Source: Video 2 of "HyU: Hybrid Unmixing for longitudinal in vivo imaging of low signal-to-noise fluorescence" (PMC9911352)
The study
The authors develop a computational method (Hybrid Unmixing, HyU) that combines spectral phasors with linear unmixing to separate fluorescent labels whose emission spectra overlap, and test it on living zebrafish embryos and mouse tissue.

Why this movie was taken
It applies the method to a volumetric timelapse of the trunk of a living triple-transgenic zebrafish embryo, Gt(cltca-citrine);Tg(fli1:mKO2;kdrl:mCherry), with no experimental perturbation. Embryos were held in agarose with tricaine and imaged on a 32-channel spectral confocal. Cyan is citrine (clathrin, in coated pits and transport vesicles); yellow is mKO2 (pan-endothelial cells, in both blood vessels and lymphatics); magenta is mCherry (vasculature). Colours mix where labels overlap. The movie includes 3D maximum intensity projections of the volume (as in the first frame) and a single z slice (as in the last frame, with a yellow bounding box), so the view changes and the clock may restart. The printed clock reads 0 min in the first frame and 301 min in the last; the interval and the embryo's exact age are not given. Scale bar 50 µm.

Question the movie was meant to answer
Can three spectrally close labels be followed separately in a living embryo for about 5 h, and what, if anything, changes in the labelled structures over that time?

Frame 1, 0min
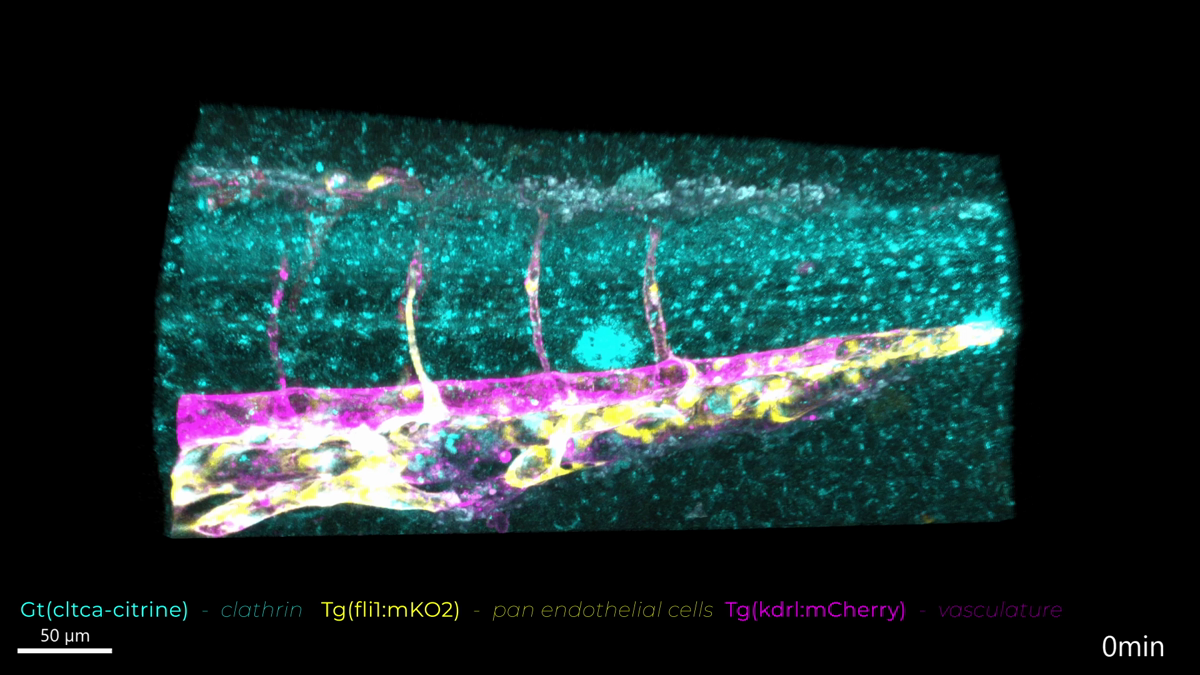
This is the tail of a living zebrafish embryo, where a young vascular network carries blood out along the caudal artery and back through the caudal vein plexus. Endothelial cells sprout dorsally from these trunks to form intersegmental vessels between the somites, and in zebrafish generally these join along the back as the dorsal longitudinal vessel. Clathrin coats the pits and vesicles that every cell uses for endocytosis and sorting. The recording asks whether clathrin, fli1 and kdrl reporters stay separable for about 5 h while the unperturbed tissue develops.

The artery is already a continuous, kdrl:mCherry-rich tube. Below it, the plexus is a mesh of channels and gaps, rich in fli1:mKO2 and in places labelled by all three reporters. Several intersegmental vessels have formed; toward the tail tip none is evident, consistent with head-to-tail maturation, and dorsal vessel segments are clear only at the anterior end. One vessel is strongly mKO2-positive with a broad base reaching the plexus, so it is probably a venous connection, whereas its kdrl-rich neighbours appear rooted in the artery. Clathrin-citrine puncta fill the surrounding tissue; the dense cluster above the artery may be a lateral-line neuromast, though a projection cannot fix its depth.

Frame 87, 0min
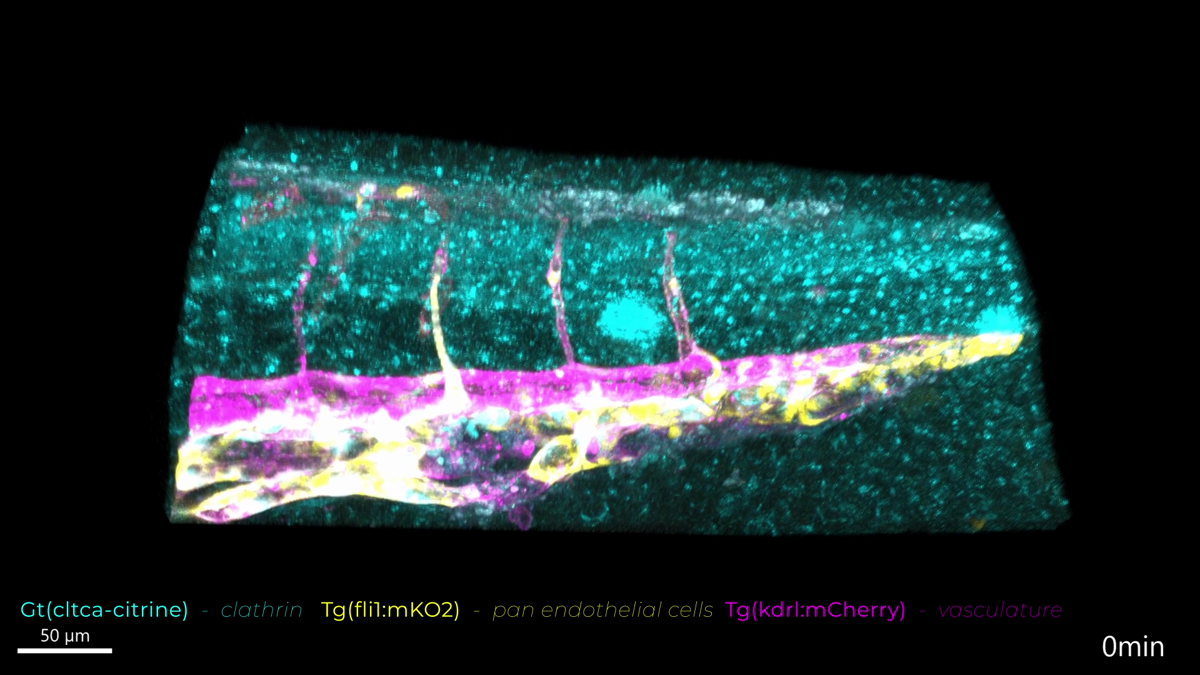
No developmental change can be read here: the clock stays at 0 min while the same volume is turned, so the apparent shifts of vessels and cells are parallax. The turn does show how the tissues are layered. The dense clathrin-citrine cluster slides dorsally relative to the artery, so it lies at a different depth. That is compatible with a neuromast in the skin, though its identity remains a guess. The clathrin-rich patch at the tail end likewise pulls away from the vessel tip, leaving that tip mainly fli1:mKO2-positive; some of its earlier triple-label appearance was therefore tissue overlapping in projection, not clathrin in the endothelium.

Fainter kdrl-positive segments separate from the two most anterior intersegmental vessels. They are probably their partners on the other side of the body, since these vessels form in left-right pairs. The strongly mKO2-positive vessel keeps its broad base at the plexus, supporting a venous connection.

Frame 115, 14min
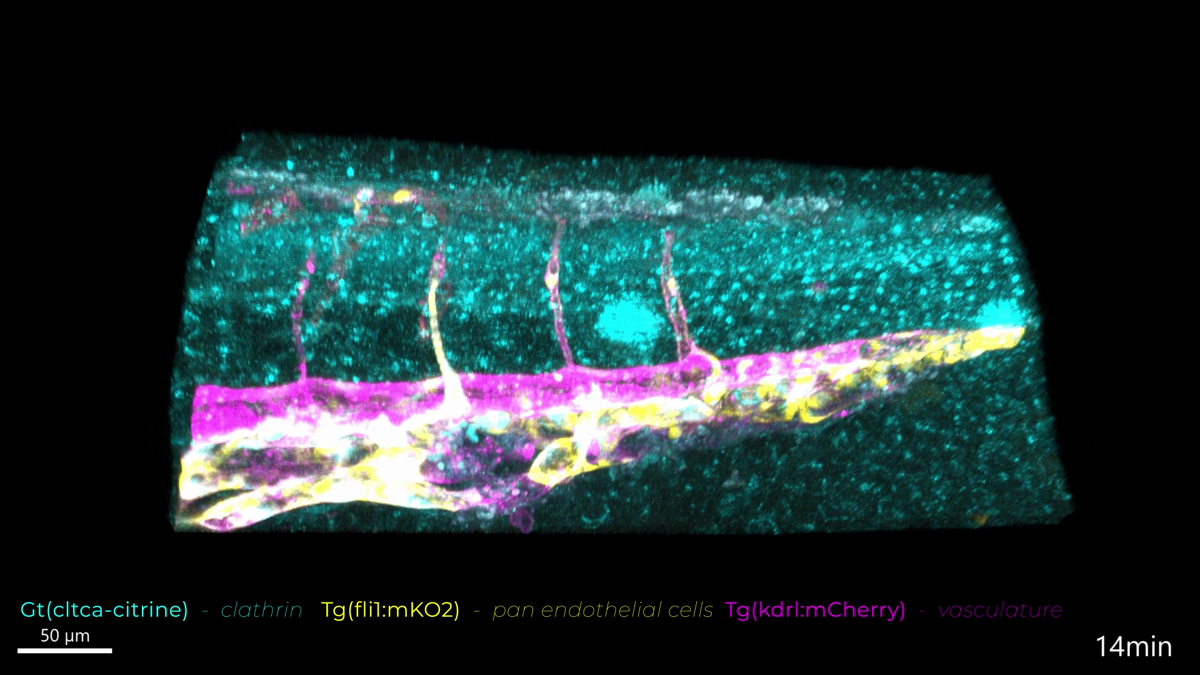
The vessels and cells cannot be read for growth in these first 14 minutes, because the movie is still showing the starting volume while the clock runs and the view settles. The unchanged intersegmental vessels, plexus channels and reporter balance therefore say nothing about whether endothelial cells are sprouting or rearranging.

The held volume does show how clathrin is arranged. The clathrin-citrine spots are several micrometres across, whereas a single coated pit is only about 100 nm wide, so each is probably the pooled clathrin of one cell, around its trans-Golgi and endosomes, blurred by the optics. Their steadiness is not evidence that these pools persist. The strongly fli1:mKO2-positive vessel has a kdrl-rich upper end, so two kinds of endothelium may already meet within it, as would happen if a venous sprout had joined an artery-derived vessel.

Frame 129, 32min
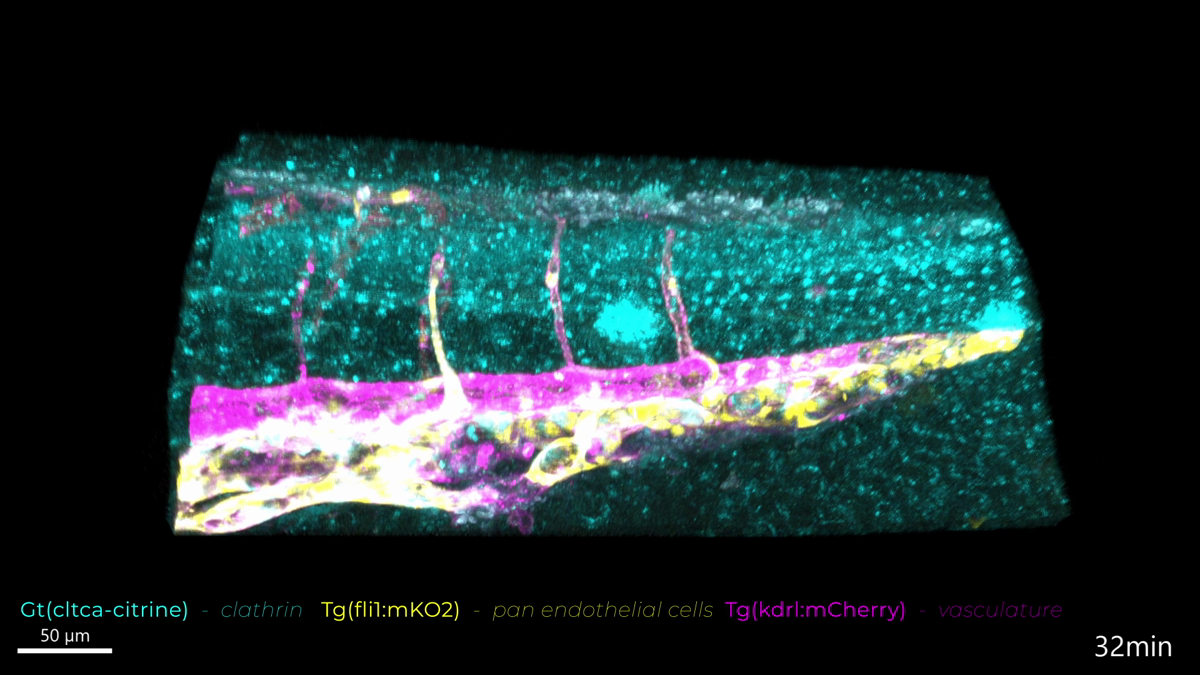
The intersegmental vessels neither lengthen nor branch visibly in this interval, while the caudal plexus is where the cells change. In the plexus pocket beneath the strongly fli1:mKO2-positive vessel, small kdrl:mCherry-positive spots give way to fewer, larger rounded bodies, and the hollow kdrl-positive ring below becomes less distinct. These bodies could be remodelling endothelial cells, or blood progenitors or macrophages carrying mCherry; in other zebrafish work, blood stem and progenitor cells settle in this caudal tissue from about 2 days (PMC5105072).

The faint kdrl-positive partner behind the mKO2-rich vessel can now be traced further toward the artery, and an mKO2-rich strip appears beside the vessel's base. Both appear together, as the plexus signal rises overall, so better capture of the far side is likelier than rapid growth.

All this happens in one step between 20 and 22 minutes, with the same images held before and after. This is the first new volume, so cells had about 20 minutes to move or change shape unseen, and their paths cannot be followed.

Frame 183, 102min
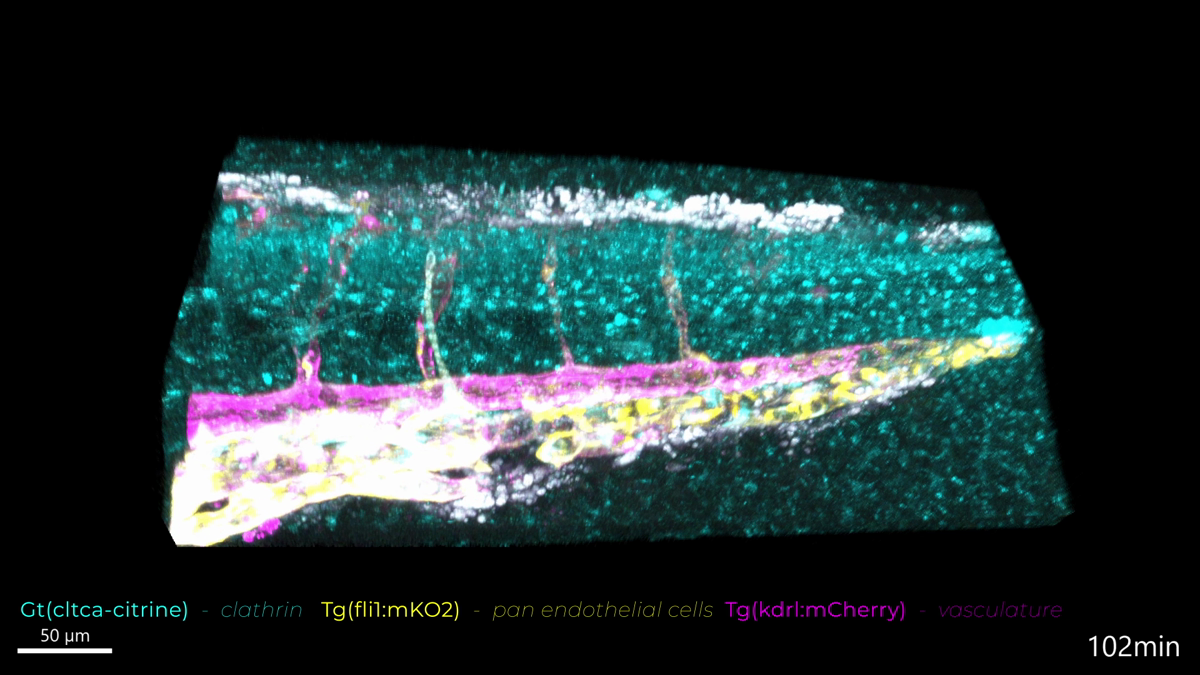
The most anterior near-side intersegmental vessel loses most of its visible kdrl:mCherry by 40 minutes and is little more than a basal stub by 81, while the neighbouring vessels dim more mildly. The dense clathrin-citrine cluster above the artery is still intact at 81, so a loss of the superficial layer does not explain this fading. Bleaching, poorer light penetration, displacement and regression all remain possible.

The cluster itself goes in one step between 99 and 102 minutes, too abruptly for a neuromast-like organ to disperse. The imaged volume has probably slipped deeper there, leaving the skin behind. In the same volume, a broad kdrl-walled base with an mKO2-positive core becomes clear at the anterior vessel, thin clathrin-rich processes radiate above it, and a kdrl-positive body lies beneath the anterior plexus. These may be newly exposed rather than newly formed.

From 40 minutes, rounded cells or granules brighten in all three channels along the dorsal margin and beneath the plexus. These bands match where zebrafish pigment cells form stripes, so they may be maturing pigment cells whose autofluorescence or reflection is shared among the labels. Drift may contribute. The fli1:mKO2-lined loop narrows, consistent with endothelial remodelling.

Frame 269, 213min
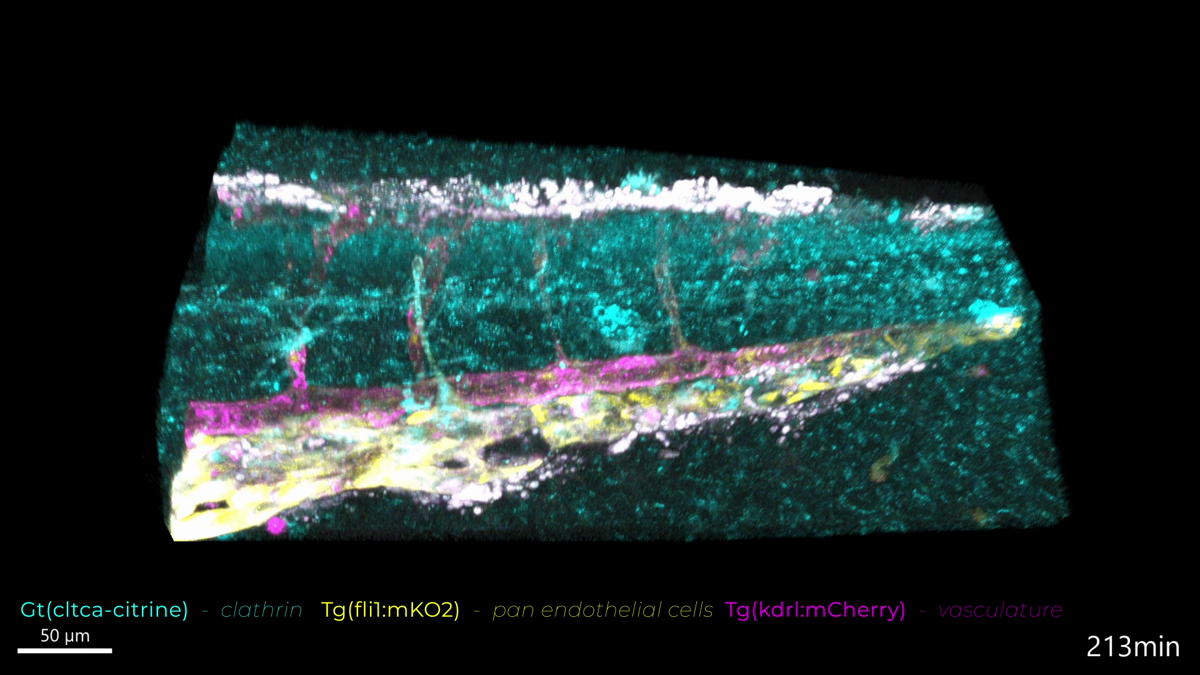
The embryo's trunk vessels keep their layout, while separate cells probably move or spread around them. Above the artery, a clathrin-citrine-rich cell that was faint at 102 minutes becomes conspicuous from 141. It sits on the anterior vessel's kdrl-positive base, sends out long thin processes and stays there to 213, so a resident pigment, mesenchymal or immune cell is plausible. In the ventral fin fold, an mKO2-positive cell appears as a faint flat body at 182–200 minutes, and an irregular, upright one lies nearer the tail tip by 202. If they are the same cell, it moved about 3 µm per minute, close to the 2–3 µm per minute of unstimulated tail macrophages (PMC6413720).

The dense cluster is partly visible again at 122 minutes, dense at 141, nearly gone at 161 and partly back by 182, so its loss was a change of imaged depth. Its cell-like granules support a neuromast. A kdrl:mCherry-positive body at the plexus's tail end and a short spur on the artery appear at 141; the spur is gone by 161 and the body by 182, so neither demonstrates recruitment or sprouting.

The plexus loses its near-saturated triple signal, exposing mKO2-rich walls around open channels, and the artery's kdrl signal declines too. Bleaching or depth change is likelier than reporter shutdown.

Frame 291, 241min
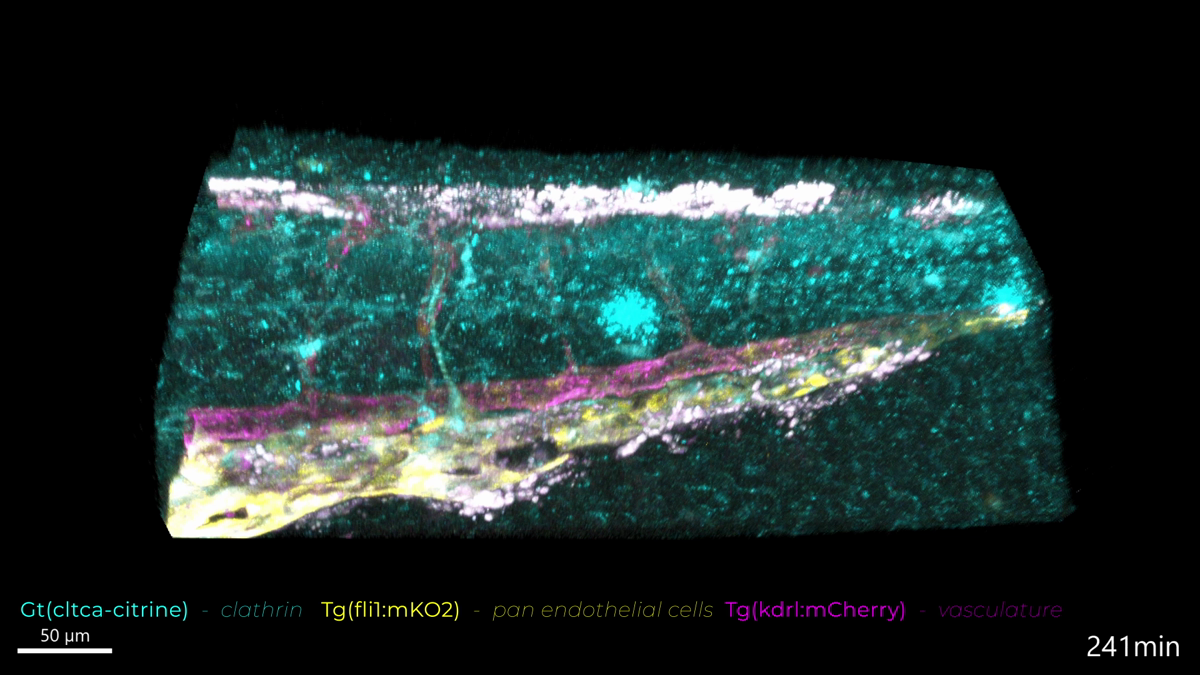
The dorsal end of the venous-looking vessel now appears to meet its neighbour. At 213 and 220 minutes this vessel, dominated by clathrin-citrine because its mKO2 has faded, ends bluntly beside a kdrl:mCherry-positive segment. By 241 its label curves up along that segment toward the back, while a thin, faint kdrl-positive limb still reaches the artery. In other zebrafish work, a venous sprout joins an artery-rooted intersegmental vessel in a three-way connection, and either the arterial or the venous limb is then lost (PMC6737902). Here the change comes in one step, as the anterior kdrl-positive stalk also fades, so a new depth exposing an existing connection is at least as likely.

The clathrin-citrine cluster is back as a dense rosette by 220 minutes and stays, further supporting a neuromast. In that same step the mKO2-positive fin-fold cell disappears and another faint body appears beneath the plexus, too far away to be plausibly the same cell, which weakens the earlier migration estimate. A clathrin-rich body also appears beside the vessel's dorsal end, and by 241 the branched clathrin-rich cell on the anterior stalk has lost most of its long processes. These cells may be changing shape, or may be captured differently. Artery and plexus keep their layout.

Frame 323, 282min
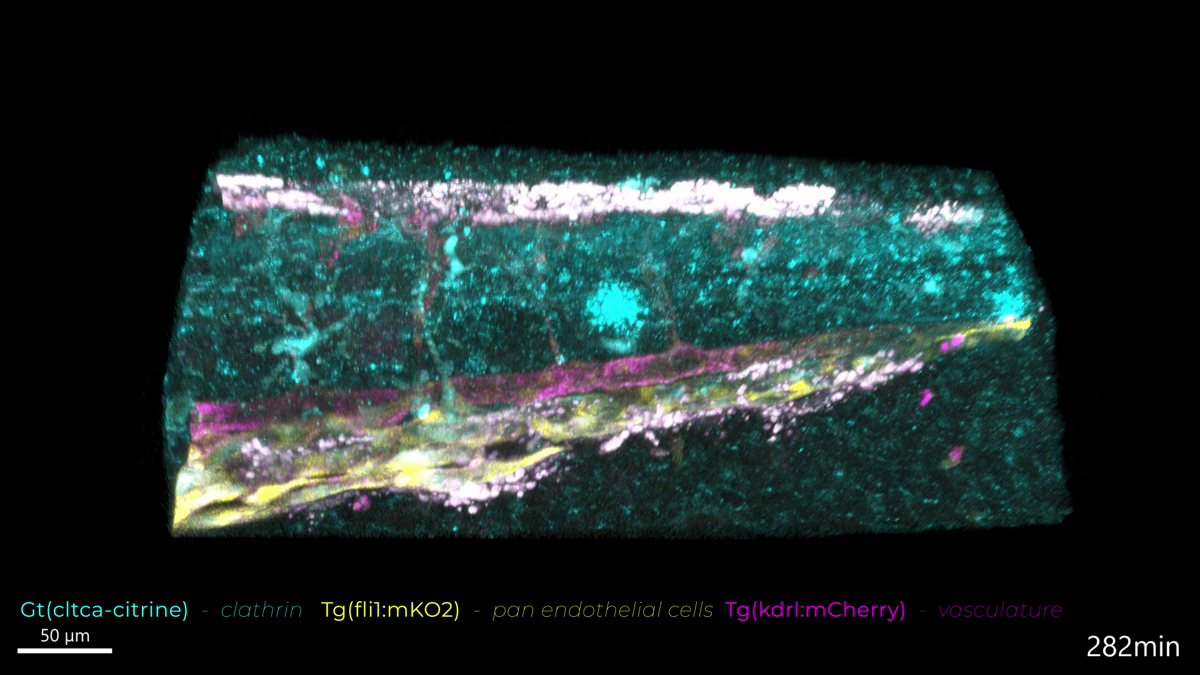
Isolated kdrl:mCherry-positive cells probably enter or move through the ventral fin fold, while the main vessels keep their layout. By 262 minutes one compact body lies below the anterior plexus and another at its tail end; by 282 several lie along the tail-end margin and in the fin fold. Macrophages or blood progenitors retaining mCherry are plausible, since kdrl is active in the blood-forming endothelium, but labelled debris is possible. If the nearest bodies match, they moved roughly 10 µm in about 20 minutes, easily within macrophage speed.

Above the artery, a clathrin-citrine-rich cell stays in place as its compact body gives way to a broader form with thicker branches. It may be a spreading immune, pigment or mesenchymal cell, but the kdrl-positive stalk beneath it is lost in the same step, so a changed depth may have exposed existing branches.

The venous-looking connection persists, and its kdrl-positive limb still reaches the artery: no regression is evident.

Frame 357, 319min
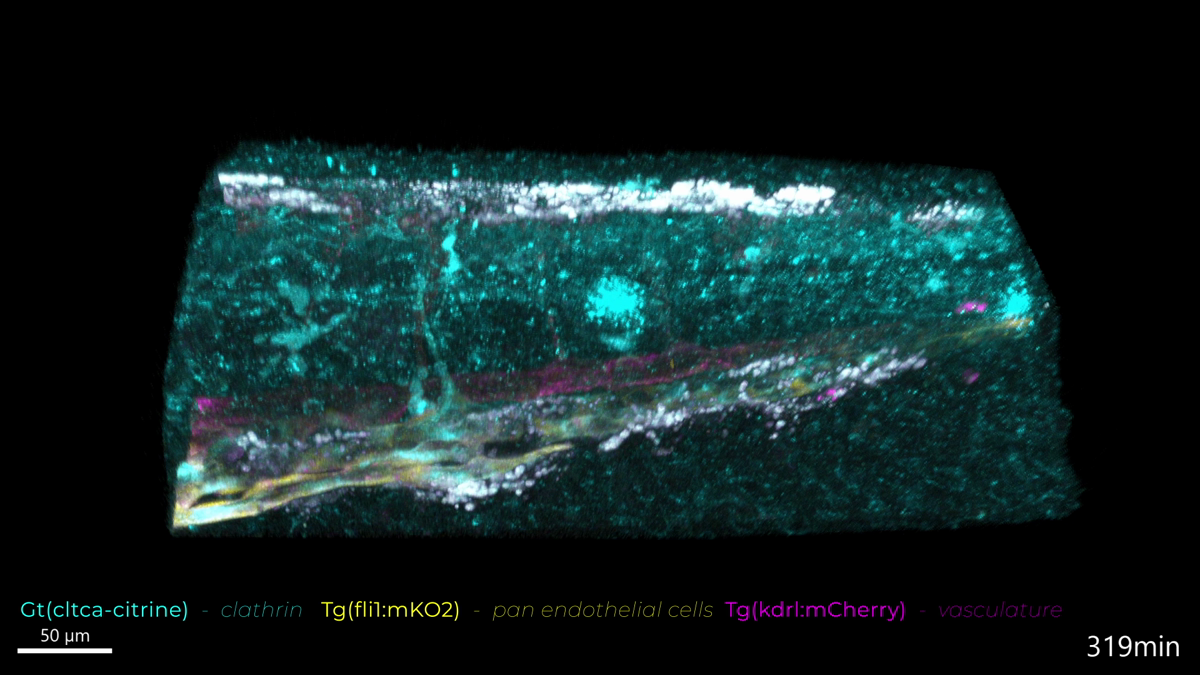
Mobile cells probably keep rearranging in the single new volume at 300 minutes, while the trunk vessels hold their layout. The clathrin-citrine-rich cell above the artery loses its thin upward branches but keeps the process pointing tailward, and a flat clathrin-rich body just dorsal to it, at most a faint patch at 262, becomes distinct. The cell may be retracting branches beside a second cell, but one step cannot separate this from better capture of a neighbour already there. The neuromast-like rosette stays in place and only dims somewhat, which makes a depth change a weaker explanation than before, though not an excluded one. The kdrl:mCherry-positive bodies near the tail end also redistribute, with one now just dorsal to the vessel tip. If neighbours match, they moved about 20–25 µm in 20 minutes, plausible for macrophages.

The venous-looking vessel's base now resolves into two clathrin-rich limbs around a gap, so the connection persists.

From 300 minutes mKO2 and mCherry fade smoothly everywhere while shapes stay fixed and citrine largely persists. This is probably a display fade, not reporter loss or vessel regression.

